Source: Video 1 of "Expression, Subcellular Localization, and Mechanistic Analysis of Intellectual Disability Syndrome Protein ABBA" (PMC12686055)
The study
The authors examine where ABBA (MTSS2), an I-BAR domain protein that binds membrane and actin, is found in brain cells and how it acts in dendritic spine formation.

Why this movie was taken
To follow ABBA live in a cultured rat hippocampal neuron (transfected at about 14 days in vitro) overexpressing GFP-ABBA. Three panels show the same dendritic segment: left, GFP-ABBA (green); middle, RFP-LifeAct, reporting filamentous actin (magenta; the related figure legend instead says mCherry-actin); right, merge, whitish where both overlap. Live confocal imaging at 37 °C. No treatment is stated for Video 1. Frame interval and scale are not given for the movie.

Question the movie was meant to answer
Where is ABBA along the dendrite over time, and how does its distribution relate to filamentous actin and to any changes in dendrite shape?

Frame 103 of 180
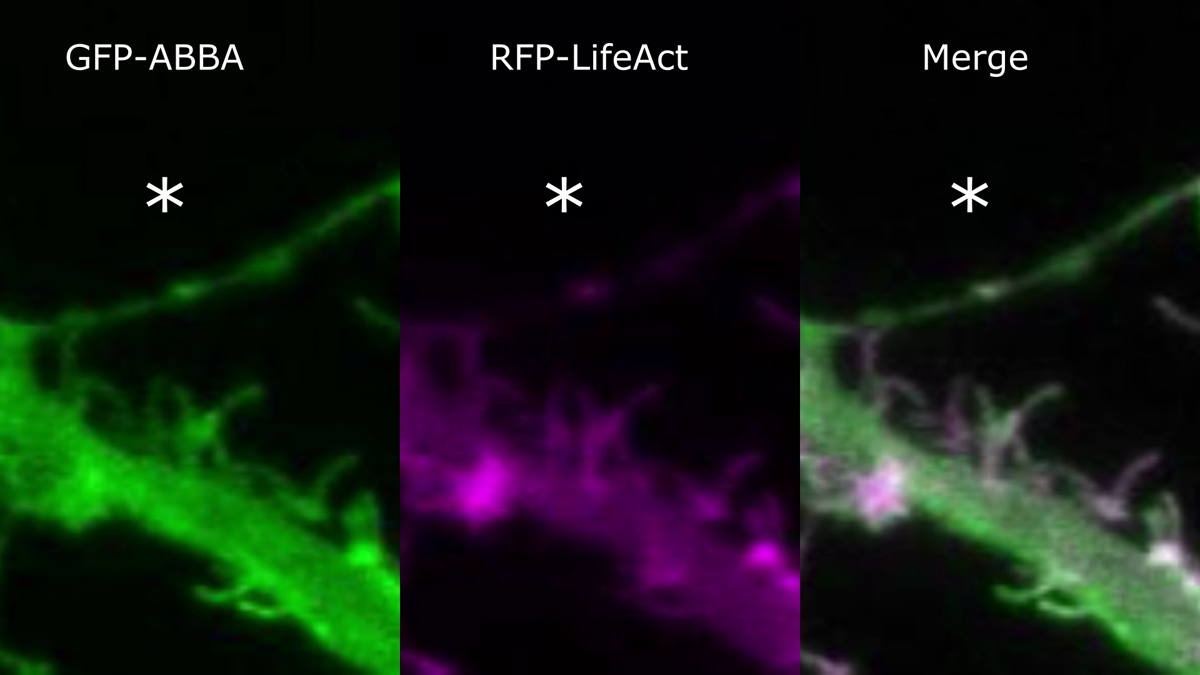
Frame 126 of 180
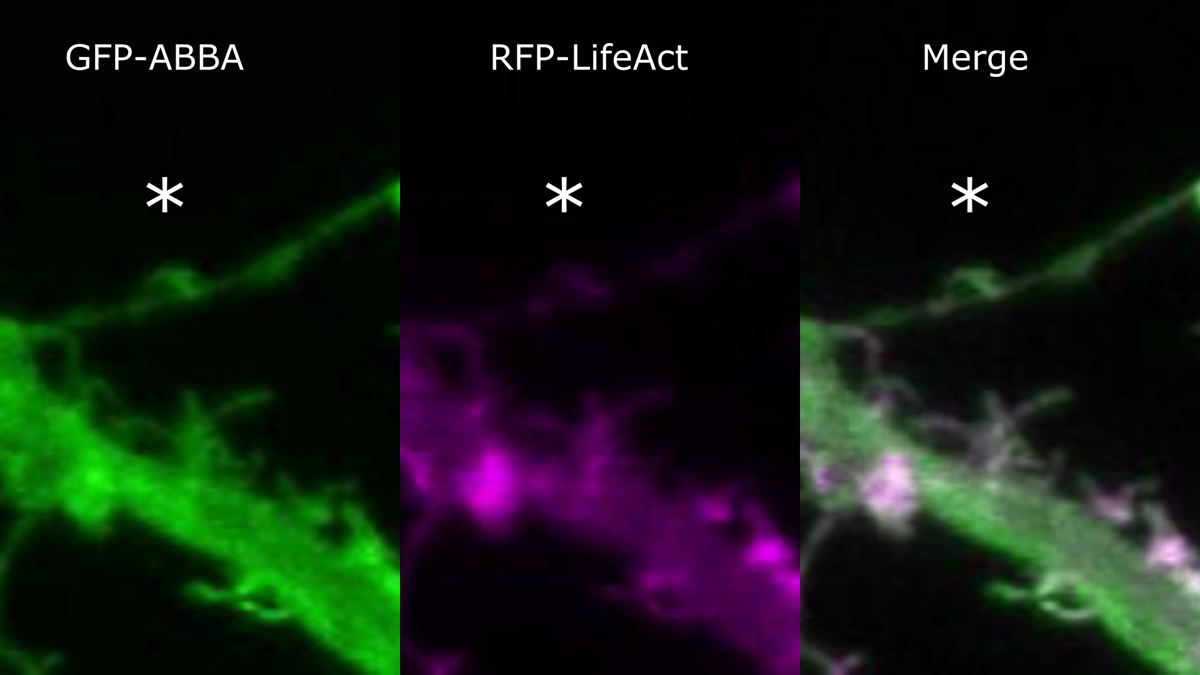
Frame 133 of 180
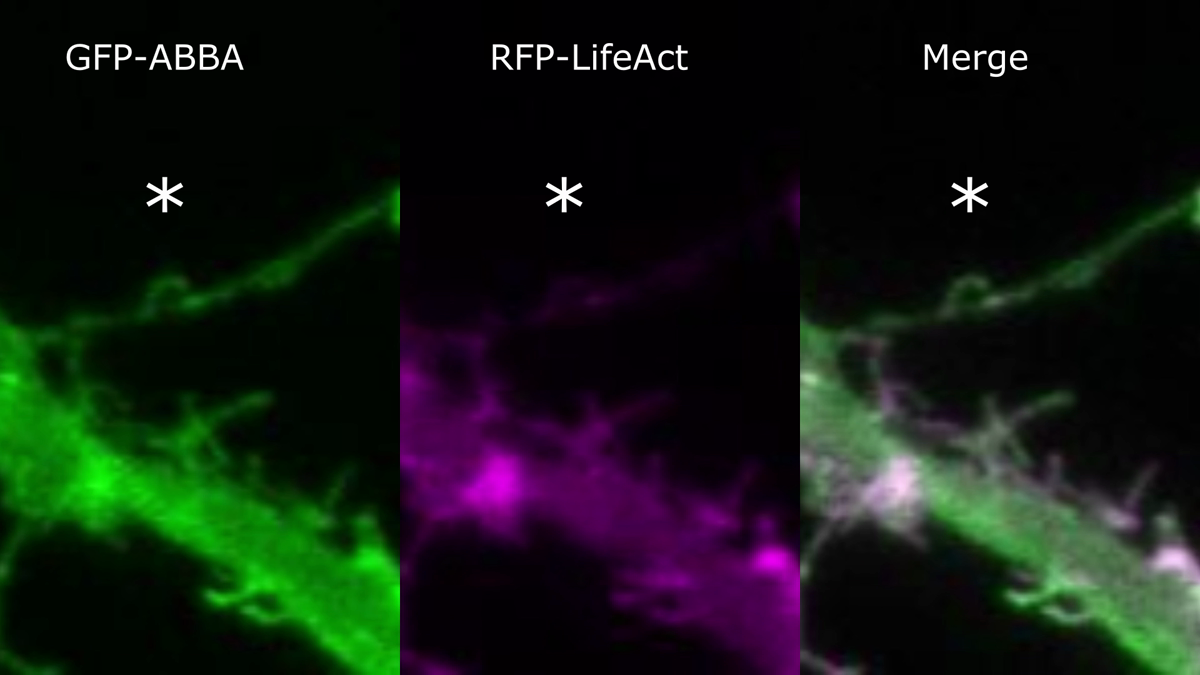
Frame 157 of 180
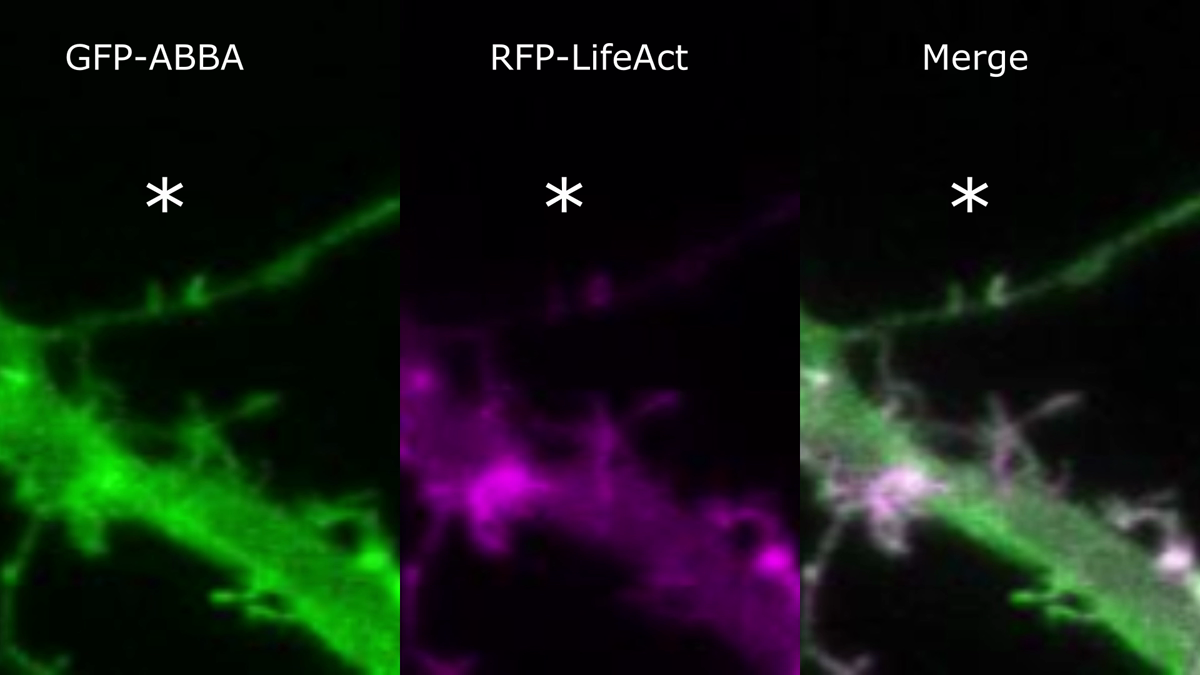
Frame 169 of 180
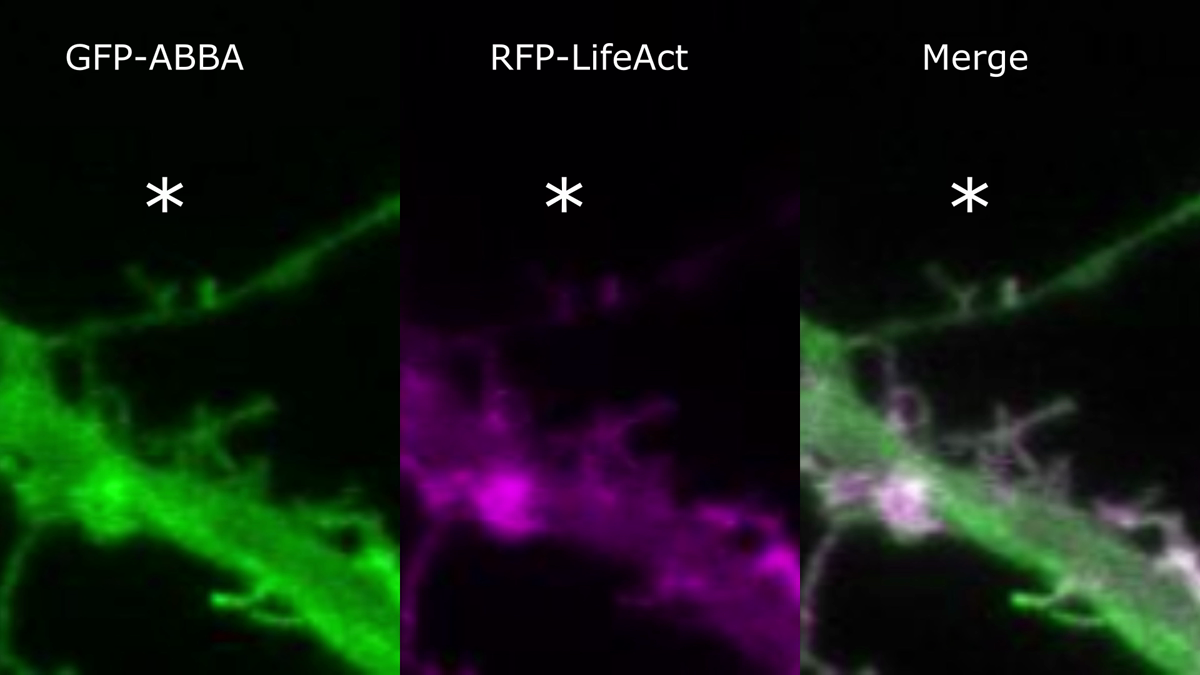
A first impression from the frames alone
A previously smooth neurite segment switches on one lasting protrusion site that builds and dismantles processes without moving along the neurite. Seen: the neurite is smooth and poor in LifeAct here until a spot of both markers appears (frames 97-108). The same place then gives one process (113), a pair (118), an arch (123-126), a stub and spot (128), a loop (133), the pair again (157-164), a Y-shaped process (169-174), and a short spike with a compact spot (180). The rest of the visible neurite forms nothing comparable. Known: in sensory axons, actin patches can precede filopodia, but such patches are usually transient. Inference: a patch that keeps re-firing suggests local memory, such as a retained nucleator, a PI(4,5)P2 domain, an adhesion or an ABBA-coated membrane remnant. All processes point away from the dendrite, which hints at a one-sided patch.

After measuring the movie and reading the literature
Nerve process sprouts from one lasting spot
In one filmed nerve cell, a smooth stretch of a thin process gained a spot of actin and the membrane-bending protein ABBA, and this roughly two-micrometre stretch kept small, shape-changing protrusions to the end of the movie; the authors marked the site and published its start.

The test the memory idea needs came out against it: after it switches on, the site is never silent, so nothing is seen to fire again from rest. The other tests it needs, placement over many neurites and faster volumetric imaging, cannot be run here. This is one site on one neurite.

The observation itself is right. A thin neurite beside the dendrite has almost no actin signal for half the movie. Then a spot of GFP-ABBA and LifeAct appears on its shaft, and process, pair, arch, stub, loop, pair, Y and spike follow. The movie holds 30 images; the event fills the last 14. Shaft ABBA rises 1.5-fold and LifeAct 2.7-fold in the same image, and both stay up in 14 of 14. Off the shaft there is nothing in images 1-17, then LifeAct in 13 of 13 and ABBA in 11 of 13, all within this stretch.

The site drifts in the image along with a neighbouring swelling. Their gap averages 88 pixels with an SD of 4, so the site is fixed to about 0.4 um. The protrusions are mainly on the far side, with a small near-side rise that may be blur. There are two feet about 2 um apart, and the arches look like the two processes joined, or the rim of a ruffle.

One detail keeps a re-used site possible. The right process loses more than half its signal in images 22-25 and recovers by image 27, while its shaft spot remains. That is one event, and at about one image a minute bending cannot be told from regrowth. The cause is untested: ABBA does not lead actin, actin rises more, and with no cell fill some GFP may be volume.

The authors picked this site themselves. Fig. 3c shows its first four minutes, the asterisk marks it, and the text reads it as ABBA clustering followed by filopodia, as for MIM and Gas7. No other figure or supplement I opened shows it. Gas7 hotspots, MIM proto-protrusions and axonal actin patches are known. What is left is ten more images of persistence, present in the video but not described in the text read. A cluster on the dendrite underside also keeps protrusions for all 30 images, so persistence is ordinary here. The other two movies give no clear second case.

Verdict: real, and mostly the authors' own example.

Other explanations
Processes and causes may overlap. (1) Collapse and fresh nucleation from a retained patch (nucleator, PI(4,5)P2, adhesion): about 15%. For: one dip and recovery of the right process, with the shaft spot kept (images 22-26). Against: signal never at baseline; the left process stands while the right is down. Separating these needs sampling faster than one image a minute. (2) A small lamellipodial sheet with arches as its rim: about 20% for part of the event, overlapping the best explanation. For: the paper says overexpressed ABBA makes such sheets and marks their edge; arch with a dim centre. Against: separate rods in images 20 and 27-28. (3) A process of another cell crossing the neurite: about 5%; it would need both markers and to begin as a spot on the shaft. Needs volumes; not testable. (4) Focus or drift: under 5%; no off-shaft hits elsewhere on the searched stretch. (5) Looped or spliced video: rejected. (6) Unlabelled partner on the far side: not testable.

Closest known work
Nearest: PMC12686055 (source, opened), same site and onset. PMC10114493 (Gas7, opened): clusters form spine initiation hotspots before filopodia, 85% of new spines had a preceding cluster, clusters outlast F-actin loss; same kind of event with an F-BAR protein; repeated outgrowth from one cluster not found in the passages read. PMC8899016 (SARM1, opened): transient axonal actin patches precede filopodia, and only 25% of wild-type filopodia exceed 60 s; sensory axons, shorter-lived. PMC8468246 (review, opened) and PMC9998662 (EVL/MIM, opened): MIM proto-protrusions before filopodia; no recurrence in the passages read. PMC5651867 (myosin X, opened): repeated filopodial extension with change of direction from an adhesion at the tip; differs in place. PMC4956757 (ABBA I-BAR nanotubes): listing only. What is left as new: about ten more minutes of persistence and remodelling at one site, already visible in the published video.

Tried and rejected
First ridge fit failed in several images and was dropped (replaced). Left-foot positions for images 19-21 sat on the window edge and were not used. The first threshold was set on the images it was then applied to; repeated leave-one-out with the same result. Against my reading: ABBA missed in 2 of 13 images, a small near-side rise, and a gap that wobbles by 16 px. Went against the first reader: no silent period, two feet, no strict one-sidedness. No loop or splice. Searches 19, 25, 33 and 34 found no report of neurite-shaft re-use, but they match titles and abstracts only. Not run: placement statistics over many neurites, since only one neurite is testable.

